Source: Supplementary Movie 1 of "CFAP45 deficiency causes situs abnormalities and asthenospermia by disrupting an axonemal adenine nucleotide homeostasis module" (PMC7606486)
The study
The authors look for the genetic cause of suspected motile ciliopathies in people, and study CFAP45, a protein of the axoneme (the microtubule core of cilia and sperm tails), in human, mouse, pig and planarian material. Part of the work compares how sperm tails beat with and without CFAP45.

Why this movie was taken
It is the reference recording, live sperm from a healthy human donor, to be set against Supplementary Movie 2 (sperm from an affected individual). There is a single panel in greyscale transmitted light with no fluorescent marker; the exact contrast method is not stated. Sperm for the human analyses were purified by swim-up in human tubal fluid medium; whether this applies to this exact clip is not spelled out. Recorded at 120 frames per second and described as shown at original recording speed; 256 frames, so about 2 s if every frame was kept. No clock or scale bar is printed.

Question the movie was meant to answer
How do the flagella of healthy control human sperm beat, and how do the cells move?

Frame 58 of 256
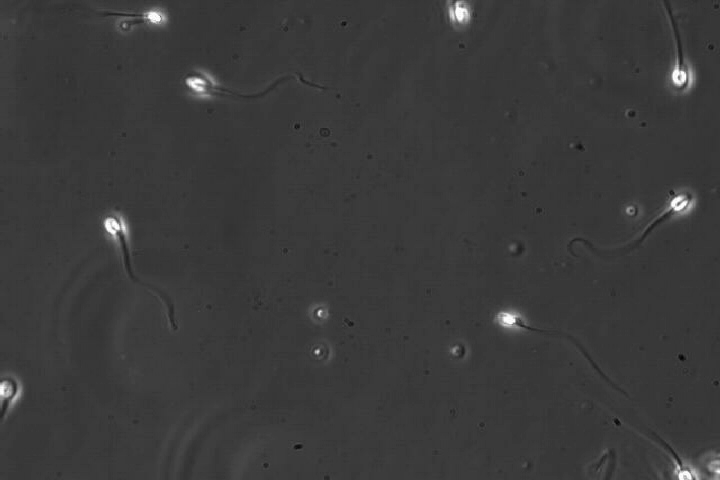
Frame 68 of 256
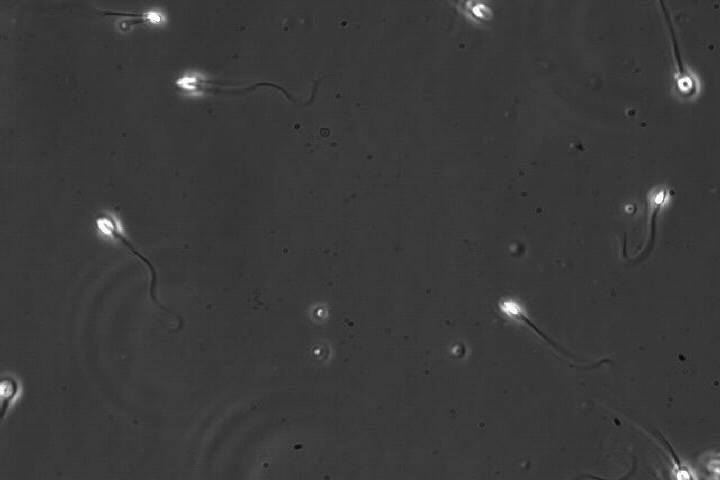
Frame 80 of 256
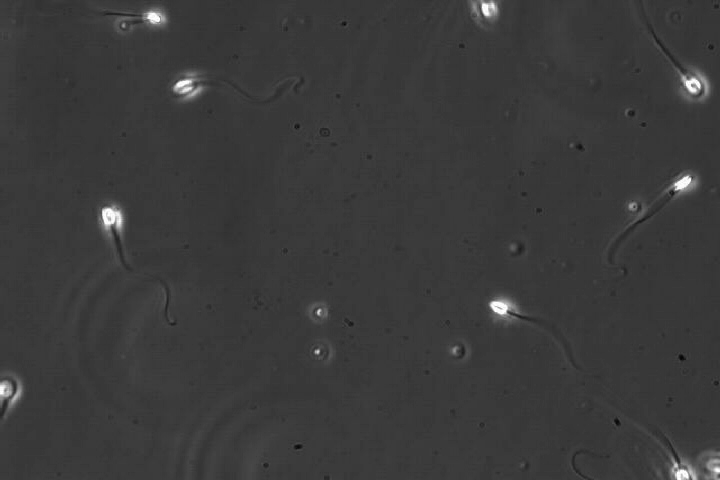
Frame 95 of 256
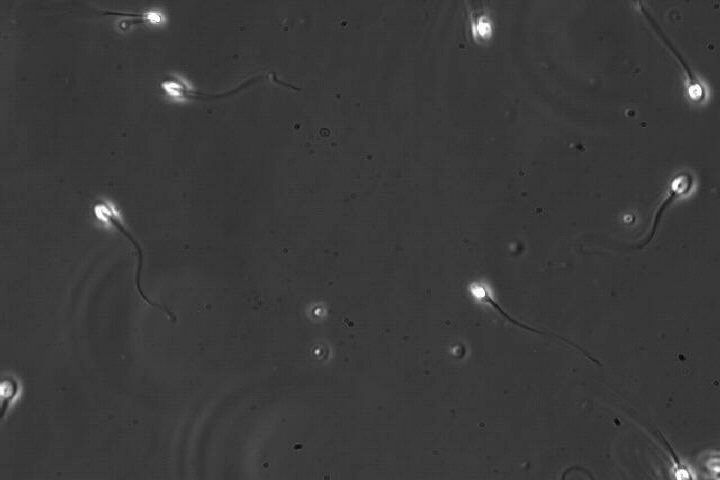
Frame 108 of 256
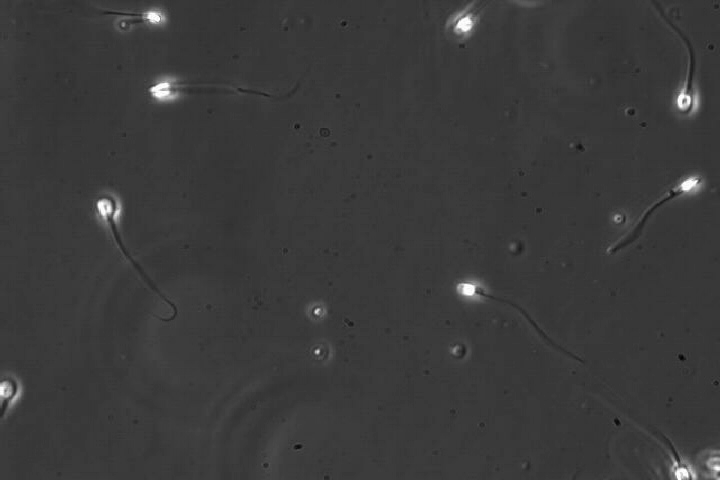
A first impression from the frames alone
A sperm head traces a slow, wide figure-of-eight with little net progress. Followed through the sheets, this head is farthest to one side near frames 52, 124 and 212 and farthest to the other near 80-88, 163-168 and 248-252. A full swing therefore takes about 80-85 frames (about 0.7 s if every frame was kept). It spans roughly a third of a flagellum length, while net advance is only about a quarter. Movement along the cell axis peaks about twice per swing (near frames 95, 134-139, 175-183 and 232). A 2:1 ratio of axial to sideways motion is expected when one left-right beat gives two thrust pulses. This cell may therefore beat only about 1.4 times per second with a very large head swing. The notes recorded only sideways drift. A slow helical or precessing path on top of a faster beat is the main alternative, because the tail is hidden.

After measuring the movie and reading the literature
One sperm head loops slowly in figure-of-eight
One healthy human sperm (1 of 6 swimmers tracked) barely advances while its head sweeps a wide figure-of-eight about 1.2-1.4 times a second, but the clip covers only about two loops and most of its tail is outside the picture, so whether the tail itself beats that slowly is untested.

What could not be tested comes first: most of this cell's tail is outside the picture, so its full beat was never seen.

The head path is real and was well described. In 1 of 6 tracked swimmers the head swings 45 pixels sideways, about a third of a flagellum, every 87-104 frames (about 1.2-1.4 Hz at the stated 120 fps), and moves back and forth along its axis twice per swing. Sideways motion carries almost only the slow frequency, axial motion mostly its double. No frames are repeated, and a stuck sperm shows about 0.1 pixel of fast-band noise. The 2:1 ratio is not special, however: a forward-swimming neighbour, C, shows 27 and 13 frames. The slowness, width and poor progress are what set this cell apart.

Does the tail beat only 1.4 times per second? The neighbours urge caution. One, E, looked like a 50-frame beater in sparse frames, yet close sampling showed its tail repeating about every 10 frames within one slow swing. Three more have slow and fast neck-angle peaks, not verified in images. A slow head swing is therefore not by itself a slow beat.

For a slow beat: the target's fast head motion is the lowest of six and has no distinct peak; adding a neighbour's wobble would have raised it visibly. Its near tail hooks one way at frames 188-206, then forms one bend on the other side at 226-248 that moves away from the head, while the neck turns without ripple.

Against: its fast amplitude, 0.52 pixel, nearly equals that of the gentlest neighbour, A, 0.54, and their fast neck motion is similar. Fast motion exceeds the noise floor sixfold and is not leakage from the slow path. A quick neck flick occurs near frames 219-227. The phase relation holds for about two swings.

I put a slow, wide beat at 45%, slow rolling or yawing with a weak fast beat at 40%, an unseen anchor at 10%. The head path is shown; the tail's beat and any cause are inferred.

By eye, 0 of 11 long tracks of CFAP45-deficient sperm repeat such loops. The paper does not report this path in what I read; Fig. 1e aligns tails to the head, and Supplementary Fig. 2 shows some compact control loops from other videos. Nearest known is drug-slowed, strongly bent human sperm, near 12 Hz. One cell for two swings is an anecdote, probably an extreme of ordinary variability.

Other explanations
1) Slow roll, yaw or precession on a weak or out-of-plane fast beat, about 40%. FOR: E swings every 51 frames (neck angle 23 deg) with a 9.6-frame ripple of 7 deg, and its tail visibly repeats about every 10 frames within one swing. B, C and D show slow (26-32 frames) plus faster (8.4-12.6 frames) neck peaks. The target keeps some fast motion, and its head brightness and outline change through the swing. AGAINST: smooth neck sweep, no distinct fast peak, a single slowly moving bend. LIMIT: the fast beat was checked in images in 1 of 5 neighbours (E); in B, C and D it is spectral only and part could be harmonics; A's neck tracking failed before about frame 80.
2) Tail tethered or blocked beyond the top edge, about 10%. FOR: low progress. AGAINST: the neck flexes and the head drifts 22-36 px. Not testable here.
3) Irregular reorientation that looks periodic over two cycles, about 5%. FOR: short record, early phase slip. AGAINST: surrogate test and four well-spaced axial peaks.
4) Tracking, focus or splice artefact, <1%.

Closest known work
Nearest: PMC4448887 (opened, passages read): adhered human sperm under 4-aminopyridine beat more slowly with more bending. Differs: drug-induced, stuck heads, median 17.9 to 11.7 Hz. What would be left as new is only a near-1.4 Hz swing in one untreated, unstuck-looking control cell.
PMC4354980 (passages read): mouse sperm; episodic rolling and transient tethering redirect paths. Same: slow head-path changes on top of a beat. Differs: mouse; no 2:1 loop in the passages read.
PMC5680276 (passages read): head-tethered human sperm, about 20 Hz beat plus second harmonic, rotating at 0-0.5 Hz. Differs: 2f is in tail curvature.
PMC8249298 (passages read): fast beat (38 Hz) with slower yaw. Differs: much faster beat.
PMC10729817 (opened, little found): human head rotation in 4D.
PMC10916019 (passages read): quotes 0-30 Hz as the human beat range, so 1.4 Hz lies inside it.

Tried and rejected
Taking a slow lateral swing as the beat: at 6-frame spacing E looked like a 50-frame beater, but 2-frame spacing and a neck kymograph showed about 10 frames on a 51-frame swing. Head-mask ellipse for orientation: unstable, the blurred head is nearly round. Cross-correlating the neck pattern: drifted badly in E late in the clip, so ridge tracking was used for the target. Bend lag across radii: tail leaves the frame. Residuals of an 84-frame harmonic fit: dominated by period drift. The 2:1 ratio as a proof of slow beating: C shows it too.

